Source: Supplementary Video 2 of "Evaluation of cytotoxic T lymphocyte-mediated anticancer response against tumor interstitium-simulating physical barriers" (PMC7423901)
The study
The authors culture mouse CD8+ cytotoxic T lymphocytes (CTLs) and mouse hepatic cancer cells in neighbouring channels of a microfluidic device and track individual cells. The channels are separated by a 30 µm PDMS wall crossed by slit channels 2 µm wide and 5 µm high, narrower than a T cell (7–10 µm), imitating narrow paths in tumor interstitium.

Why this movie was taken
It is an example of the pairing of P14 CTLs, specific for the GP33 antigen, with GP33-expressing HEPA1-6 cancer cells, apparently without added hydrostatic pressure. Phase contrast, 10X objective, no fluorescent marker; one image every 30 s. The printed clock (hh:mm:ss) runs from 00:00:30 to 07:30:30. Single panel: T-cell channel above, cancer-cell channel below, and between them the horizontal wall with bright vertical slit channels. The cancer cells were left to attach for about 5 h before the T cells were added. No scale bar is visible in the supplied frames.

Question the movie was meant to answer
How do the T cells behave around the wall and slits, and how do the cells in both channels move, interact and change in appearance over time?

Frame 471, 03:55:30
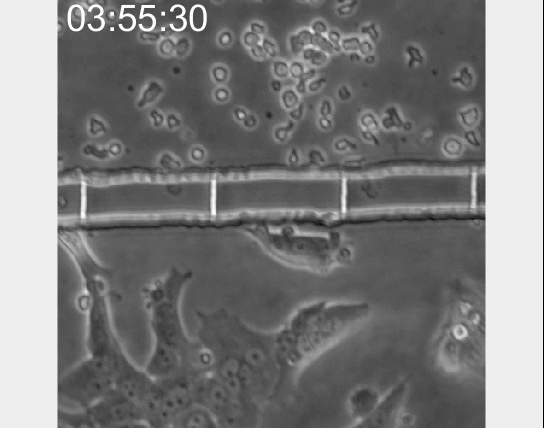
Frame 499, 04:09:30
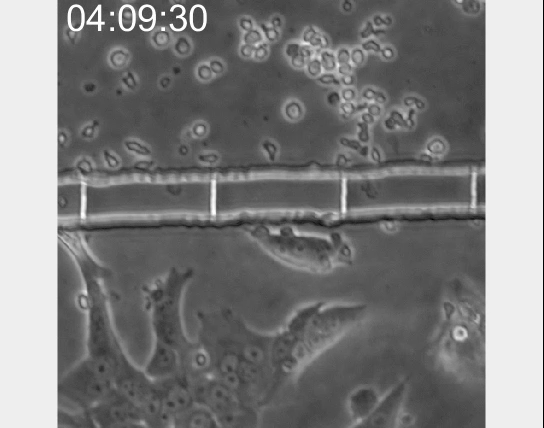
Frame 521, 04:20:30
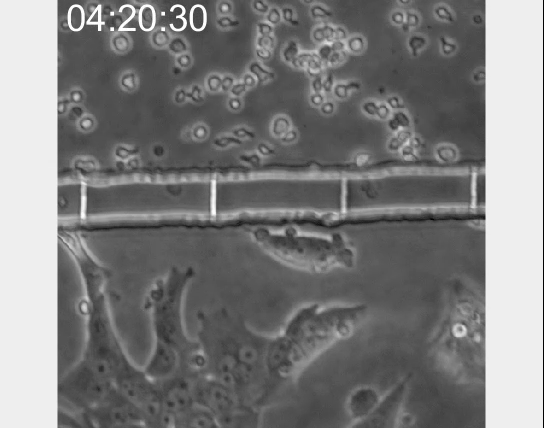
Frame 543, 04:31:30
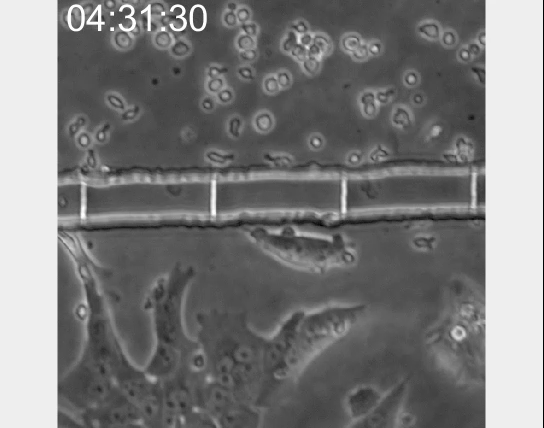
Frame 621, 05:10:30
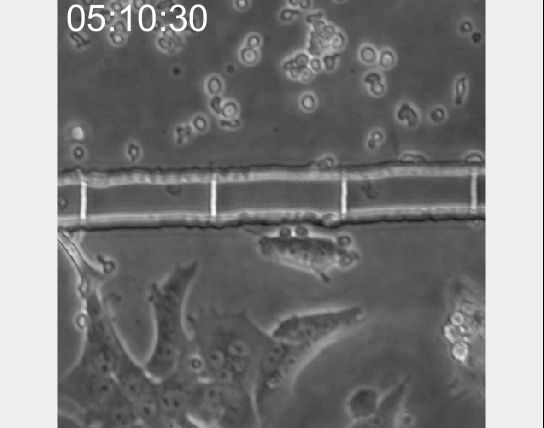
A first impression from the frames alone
An oversized, round, almost non-crawling cell drifts steadily to the most-used slit. Seen: from about 03:51 to 06:41 the sheets show a round cell clearly larger than its neighbours, often with one or two small CTLs attached. Its position shifts slightly from sheet to sheet toward slit two, and it joins the crowd at that mouth by about 06:38. It covers roughly 60 µm (scaled from the 30 µm wall) in over two and a half hours, far slower than the roughly 10 µm per minute of crawling CTLs. The notes do not mention it. Inference: it could be a T-cell blast, a stalled or dying cell, or a stray cancer cell. A passive cell drifting toward a slit would act as a flow tracer. A weak residual flow through slit two could then help explain why that slit has about half of the counted passages, although no pressure was apparently added. Attached CTLs could also tow it.

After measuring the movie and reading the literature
A large slow cell wanders to the wall
One large round cell in the T-cell channel really does take nearly three hours to reach the wall beside the second slit, but it backs up and changes shape on the way like a slow living cell, and this movie gives no good evidence that it is a float revealing a hidden current.

First, what could not be tested: flow itself. Too few free particles could be linked to measure it, and no marker identifies the cell.

The first reader saw an oversized round cell move from below the CTL cluster to slit two and asked whether it was a float revealing a hidden current. It is real and is one cell, followed minute by minute from frame 401 to about 803. The wall moves only about one pixel. Using the 100 um slit pitch as ruler, its net shift from frame 461 is about 80 um in 171 minutes, about 0.5 um/min, against roughly 10 um/min for crawling CTLs.

'Steadily' and 'passive' do not hold. Seven of 20 ten-minute steps go backwards. The cell tapers, elongates, takes a waisted shape at frames 577-583 and becomes one round cell again. That is a living cell with weak motility. It is also not the only large round cell.

Some results go against a plain random walk. The cell has a net bias toward the slit (p=0.01-0.03, uncorrected), and no control fragment matched its pace (0 of 12). It was chosen because it moved, so I give this little weight, but a weak chemical cue or a weak current assisting a live cell stays open.

A current drawn into slit two should quicken near the mouth; the measured approach does not, though errors allow only about a two-sigma statement. Nearby round-cell fragments average no approach, yet 7 of 12 do approach and they may be only about three cells. One neighbour came from 92 to 67 px and then went back to 75 px. Towing is not supported: the cell gains when free (74 steps) and loses in contact (14 steps), with contact scored crudely.

Slit two carries about 7 of 15-16 passages, compatible with chance, and 5 of those 7 come before frame 600, so this cell cannot explain them. It reaches the wall about 13 um left of the slit, and no passage is seen.

Likely identity is an activated lymphoblast; a leftover priming B blast is possible. The source shows the cell unmarked in Fig S1 and does not discuss it. Slow CTLs among fast ones are already described (PMC4011687). The other movies cannot test it. The claim covers this one cell only; its cause of motion is untested.

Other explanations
(1) Passive tracer of flow into slit 2, about 8%. For: net bias; the vessel channel is perfused at 0.1 uL/min, so a small standing flow is possible. Against: reversals, shape change, no quickening near the slit. A weak uniform flow helping a live cell is NOT excluded; no usable particle test.
(2) Towing by attached CTLs, about 5%. Free steps 0.67+-0.19 px/min toward the slit (n=74), contact steps -0.64+-0.31 (n=14); step size does not rise with contact (rho=-0.12, p=0.08). Contact was scored only by dark pixels at 13-18 px, so round bright partners were missed; contact sample small.
(3) Weak chemotaxis toward the slit, about 17%. For: net bias; recruitment by dying cancer cells is inferred in the source and CTL swarming is published. Against: no common approach among nearby round-track fragments. No gradient measured.
(4) A different identity, stray cancer cell or residual B-cell blast, about 10%. LPS-activated B blasts primed the T cells. It never spreads in 3 h 20 min, which argues against a cancer cell. The movie cannot separate a T from a B blast.
(5) Dying cell: not before frame 800, since it deforms and re-rounds; possible afterwards.

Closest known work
Nearest: PMC4011687 (opened, passages): CTLs in vitro range from fast movement to arrest, with very slow and very fast cells in one short-stimulation population. Same: slow cells among fast ones. Differs: no slits; no link to size in the passages read. Left as new: nothing beyond this one track.
PMC7423901 (source, opened): uneven slit use and crowds, for populations, not this cell.
PMC7669268 (opened, passages): CTL swarming by CCL3/CCL4; bears on rival 3 only.
PMC10651737 (opened, passages): T cells on ICAM-1 crawl upstream in flow, so an adherent T cell is a poor passive tracer; imposed shear there.
PMC4346633, PMC6426761 (search openings only, a check, not opened): CD8+ T-cell division and family size; no test of this identity.

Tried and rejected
A fixed ring-kernel tracker jumped between cells and was discarded; replaced by hand waypoints plus local ring fit, checked on overlays, which sit off-centre when the cell is elongated. Free-particle flow tracking failed for lack of links. My first statement that twelve other round cells do not approach was too strong: they are 12 fragments, perhaps three cells, 7 of 12 approaching. Slit traffic from kymographs, counted by eye: about 7 complete passages at slit 2 of 15-16 over four slits, so 'about half' is fair but not clearly uneven (p=0.06-0.08); 5 of the 7 precede frame 600, when the cell was still about 70 px or more away. Mitosis at 577-583 was considered: the waist relaxes and one round cell remains, so no division is shown.

